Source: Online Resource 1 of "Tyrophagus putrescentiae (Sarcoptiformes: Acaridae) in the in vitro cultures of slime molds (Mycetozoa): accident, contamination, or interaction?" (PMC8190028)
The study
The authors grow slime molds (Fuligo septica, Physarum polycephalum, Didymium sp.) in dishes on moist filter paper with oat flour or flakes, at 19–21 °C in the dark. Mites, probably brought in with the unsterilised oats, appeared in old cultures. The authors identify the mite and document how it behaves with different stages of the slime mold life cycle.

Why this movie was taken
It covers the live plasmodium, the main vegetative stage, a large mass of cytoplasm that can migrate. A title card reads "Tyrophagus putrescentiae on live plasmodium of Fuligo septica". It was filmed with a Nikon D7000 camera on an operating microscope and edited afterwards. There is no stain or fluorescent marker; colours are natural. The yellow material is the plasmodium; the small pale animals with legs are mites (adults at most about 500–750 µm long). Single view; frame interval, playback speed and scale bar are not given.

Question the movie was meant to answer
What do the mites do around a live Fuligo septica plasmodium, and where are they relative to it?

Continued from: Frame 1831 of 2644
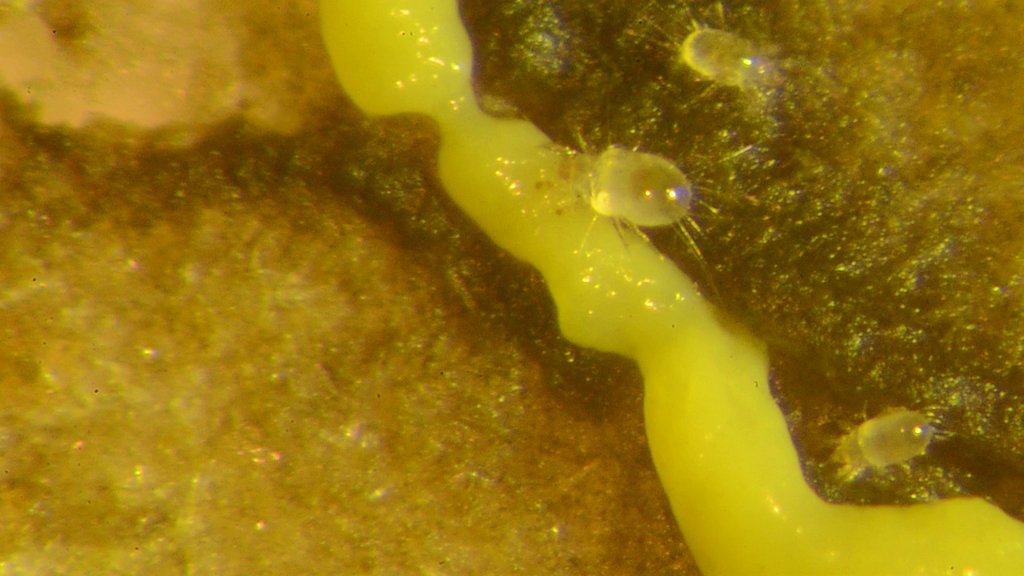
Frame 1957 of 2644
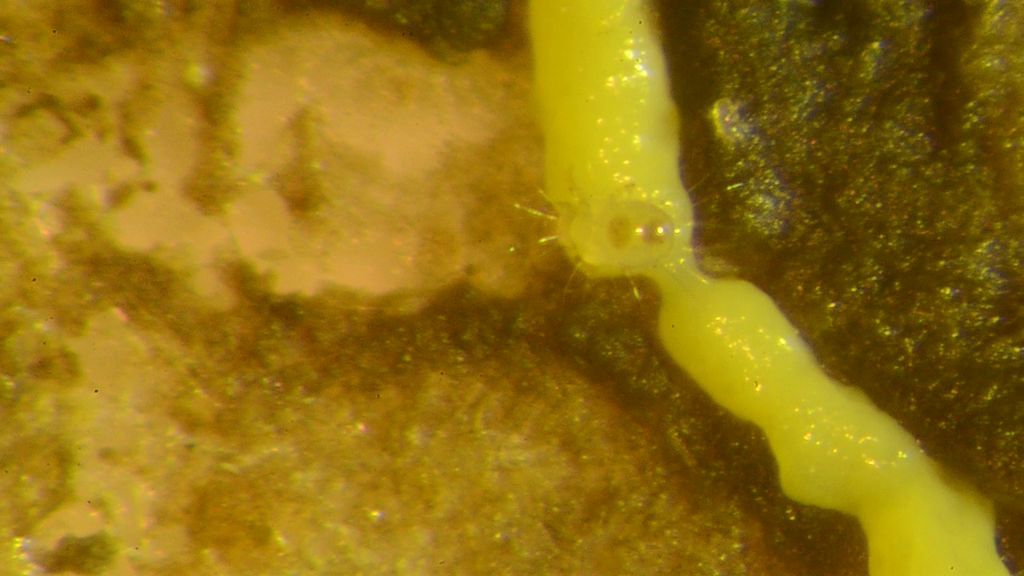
The mite moves from the vein's flank onto its top, so the living surface now carries its whole weight. It first draws its front end off the swelling, walks along the flank to the nearby neck, then climbs over quickly and lies across the blunt end of the next, thicker segment, with its front at the far edge. A crossing is therefore possible. Choosing the neck may mean following slime or odour, or simply an easy step up.

The swelling it left looks smooth, and the old corner farther along keeps its shape, so the mite's long stay left no visible wound; slime covering and gel-like outer cytoplasm probably bear the animal. The cell shows no clear recoil or engulfment. Cytoplasm shows through the translucent mite, so its overall tint is not evidence of a meal. Two brown spots stand out in its hind body, probably gut contents of unknown origin.

The more distant mite turns and walks away, whereas the small one stays facing the bend until it leaves view, so attraction to the cell is not uniform.

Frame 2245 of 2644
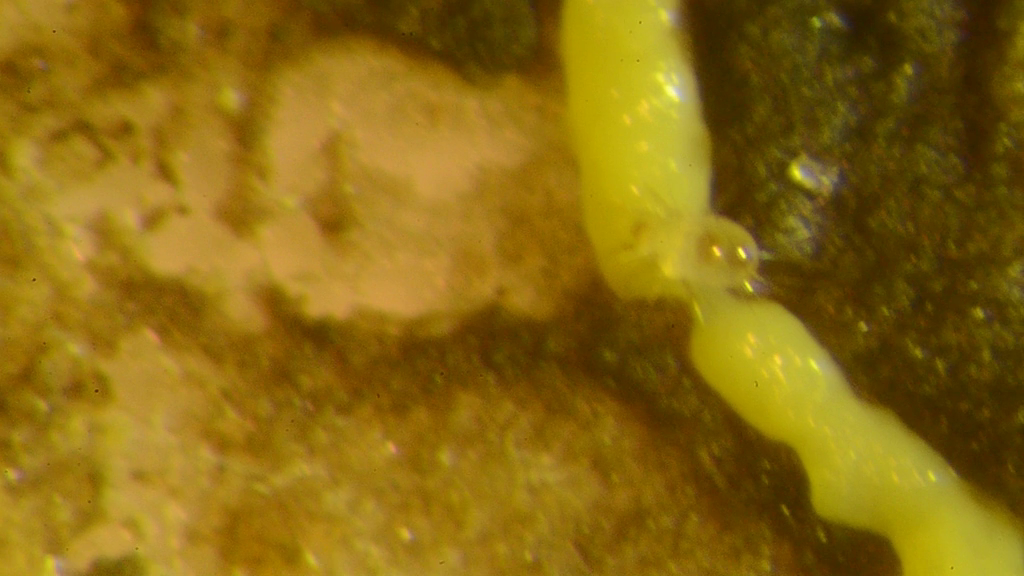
The mite has not finished crossing the vein. It backs partly off the top and then stays there with its front end still on the living cell. Its rear slips gradually back over the flank it climbed, while the brownish, probably mouthpart, end draws back from the far edge onto the cell's upper surface. After this fairly slow shift, it holds nearly the same pose with its swollen rear overhanging. This interrupts the crossing and favours local tasting or grazing of slime, surface microbes or cytoplasm, although resting remains possible and no intake is resolved.

The vein bears the mite without visible leak, recoil or engulfment, and the surface the mite uncovered looks smooth. The neck persists and the thickness of the neighbouring segment stays nearly constant, so no pulse is detectable here, although slow contractions could outlast the view.

A small pale body nearby, probably a juvenile mite, shifts slightly away from the cell.

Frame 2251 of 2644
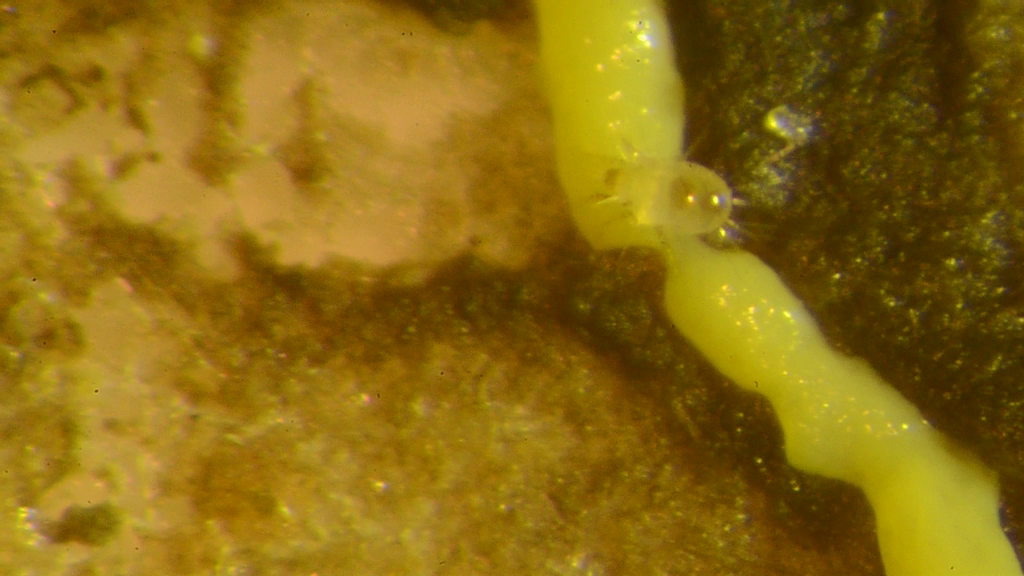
The mite keeps its place on the live vein and the plasmodium keeps its form, so neither visibly changes state over these few frames. The vein, substrate and small pale body shift together as the view is moved, so this is not plasmodial migration.

Relative to the neck, the mite makes at most a slight postural adjustment. Its front body and legs, now clearer with sharper focus, lie across the cell's upper surface, and its rear still overhangs the flank it climbed. Its front takes on the tint of the cytoplasm beneath, as expected of a translucent body, so that tint cannot reveal a meal. The brown tone in the overhanging rear combines dark substrate seen through the body with spots that it already showed over the cell, probably gut contents.

The persistent hold still fits slow grazing on slime or cytoplasm, or simply rest, but the interval is too short to separate them. The vein shows no leak, dent or recoil beneath the animal, and its constrictions remain.

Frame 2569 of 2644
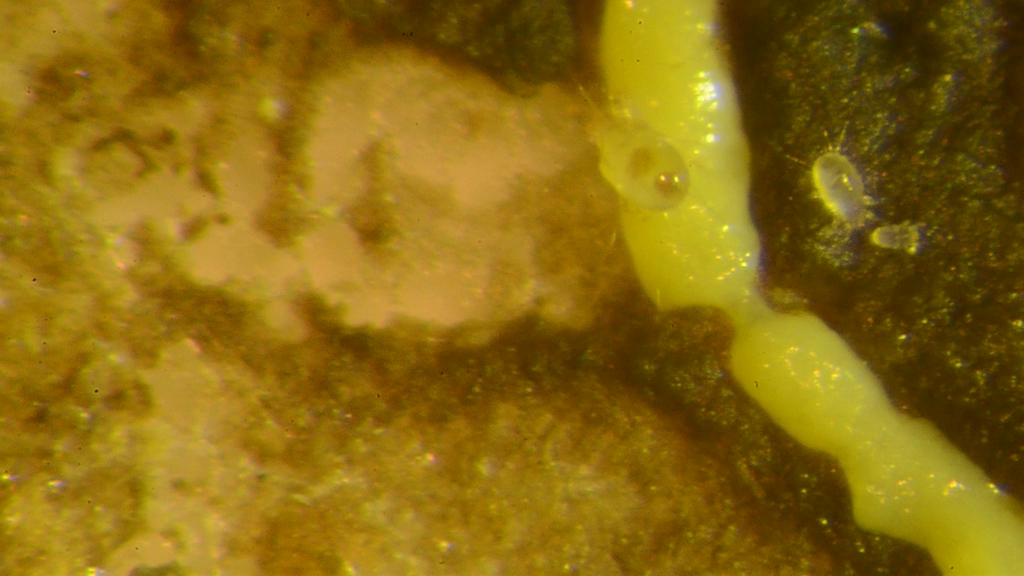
The mite ends its long stay at the neck and resumes its crossing of the living vein, walking over the top toward the flank opposite the one it climbed. For most of the interval it holds its place, moving its legs and drawing its front end slightly back, then it moves off quickly. Its front now hangs over the far edge while its rear rests on the cell. A long stay followed by fast walking fits a crossing interrupted by tasting, grazing or rest, but no intake is resolved.

The two brown spots in its hind body remain plain now that it lies wholly over cytoplasm, which supports internal contents, probably in the gut, though they cannot show what was eaten.

The vacated surface is glossy and smooth, without leak or recoil, and the neck persists. Another mite arrives near the vein on the side the first one came from, but moves to the small, probably juvenile one instead of climbing, so contact with the plasmodium remains optional.

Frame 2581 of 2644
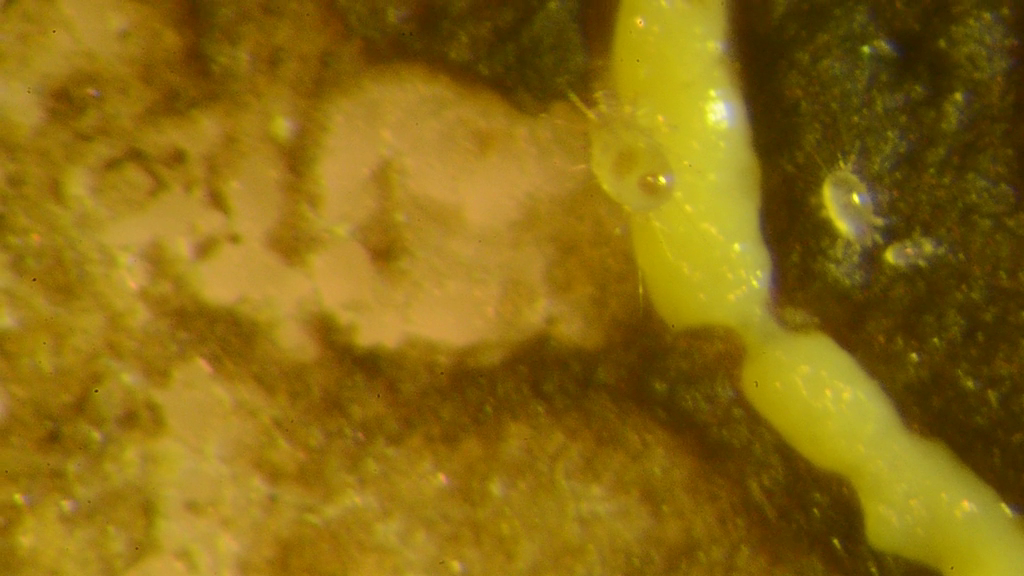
The mite continues off the living vein, stepping farther over the flank opposite the one it climbed, so it is now leaving the cell by its far side rather than grazing there. It makes a short, quick move outward and slightly away from the neck, spreading its front legs beyond the cell margin, then nearly holds its place. Its rear still overlaps the flank, so the crossing is incomplete. The front legs are probably feeling for a foothold or for chemical cues on the substrate. The two brown spots travel with the hind body as it moves, which supports internal contents, probably in the gut, though their source stays unknown.

The plasmodium releases the mite without visible stretching, leaking or recoil, so its slime does not hold an animal this size fast. The neck persists. The vein and substrate shift together because the view moves, not because the cell migrates. Across the vein, on the side the mite came from, the larger mite stays put while the small one shifts slightly beside it, and neither approaches the cell.

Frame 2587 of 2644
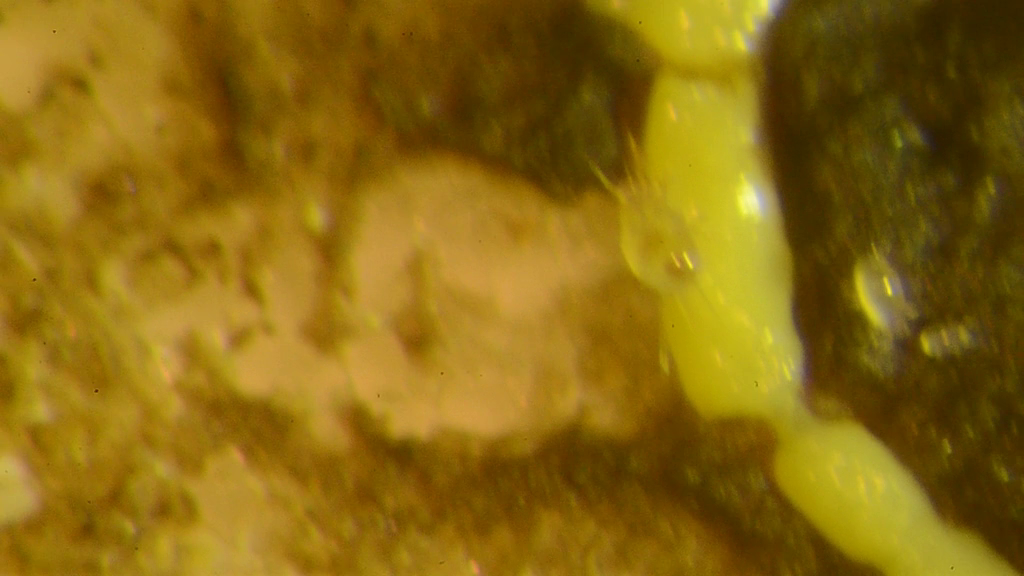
The mite pauses partway off the living vein, and the plasmodium does not change visibly. Vein, substrate and the two mites across the vein all shift together as the view moves, so nearly all the apparent motion is not biological. Relative to the lower neck, the mite advances at most a small fraction of its body, slightly farther along the flank. Its front legs still reach beyond the cell margin and its rear still rests on the cell. It is probably testing for a foothold or chemical cues before stepping down, though it could also follow the flank again, so its departure is not settled.

The segment's far constriction comes back into view as a sharp crease across the vein. Its presence well away from the mite again favours a standing beaded form over a response to contact, but whether cytoplasm still flows through such necks cannot be seen. The flank beneath the mite shows no leak or recoil.

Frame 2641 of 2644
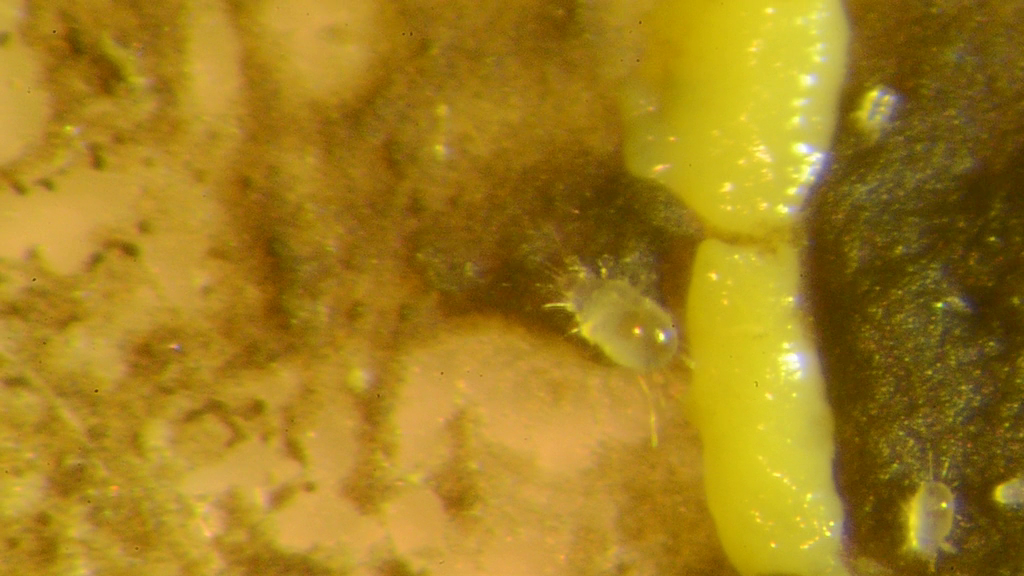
The mite completes its crossing of the living vein and now stands on the moist substrate on the side opposite the one it climbed, so the plasmodium has served it as passable ground as well as a place to linger. It first keeps its rear on the flank while its front legs work beyond the cell margin, then eases forward and draws its hind body clear, ending headed away from the cell. This favours a foothold search before stepping down over following the flank again.

Slime and gel-like outer cytoplasm probably bore its weight without gripping it: the vacated flank is smooth, with no drawn-out strand, leak or recoil. Off the cell, the body looks pale and translucent, with no obvious plasmodial pigment inside or clinging to it. That gives no support for a large cytoplasmic meal, but cannot exclude small amounts or slime grazing.

Across the vein, the larger mite shifts slowly past the small one without climbing, and another small pale body, probably a mite, comes into view close beside the broad next segment. At this site, then, contact with the plasmodium is optional and reversible.

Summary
A *Fuligo septica* plasmodium is one giant, wall-less cell, held by membrane, slime and gel-like outer cytoplasm. Small mites lived around and on it, apparently using its edges as foraging ground, its gaps as shelter and its surface as passable ground. The film joins several sites, so it is not one continuous history. Mites first crowded the margin and occupied an opening in the cell (frames 163–367). At the next site one walked off the plasmodium over its dense rim (385–613). At the third, a hollow between lobes held about eight mites and, after a dissolve between two takes, grew to about eleven, some arriving across the living cell (631–1147). Others then faced a margin or a brown deposit between lobes (around 1195). Finally, one mite approached a vein, climbed one flank, stayed long at a neck and on the top, then crossed and stepped off the far side (1271–2641). Throughout, the plasmodium showed no clear recoil, engulfment, leak or wound. Streaming could not be seen, and playback speed is unknown, so slow responses could be missed.

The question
The movie answers this partly. Position is clear: mites gather mostly beside the plasmodium and in its gaps (163, 613, 631–1147, 1195), and some walk or rest on its surface (385–613, 1147, 1957–2569). They search, cluster, cross the cell completely and leave it freely (2641). Some come close and turn back without climbing (1736–1776), and one walks away (1271–1321). Contact is therefore optional, and the plasmodium did not trap any mite we could follow.

What they eat is not answered. Mouthparts held at one spot on the hollow's film (829–1147), at the brown deposit (1195–1261) and at the vein (1417–2245) fit grazing, but no intake was resolved. Attraction to the living cell is also unproven: in the study's control cultures without slime moulds, mites likewise form tight clusters, along the edge beside the dish wall. Crowding at edges and together therefore does not need a plasmodium.

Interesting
Mites accumulated in the hollow after walking over the lobes (841–1147). Moisture, food or aggregation pheromone could hold them there, and the clusters in the control cultures make company alone a real candidate. The increase is clear within this site, its cause a guess. Agar hollows differing in humidity, slime and prior mite occupancy would separate these.

One mite turned a short crossing into a long visit: it left one neck, returned to a swelling, then stayed longest near the next neck before finishing (1513–2641). Necks might collect slime or microbes, or simply give footing. I am confident of the stay and the crossing but not of a preference, since this is one animal. Dwell times on necks and swellings, plus labelled plasmodium traced into mite guts, would test preference and feeding.

The vein kept a beaded form, with constrictions present before the mite arrived and away from it (1336–2641), and the thickness of one segment stayed within about 3% (1966–2561). This could reflect local contraction, drying or early fragmentation. However, plasmodia of the related *Physarum* pulse with periods of about 0.6 to 2.4 minutes (PMC6478327), and if the film runs at ordinary video speed the whole vein shot lasts only about a minute. A slow pulse is therefore not excluded. Longer time-lapse with tracked granules, with and without mites and at controlled humidity, would show whether cytoplasm still passes through the necks.

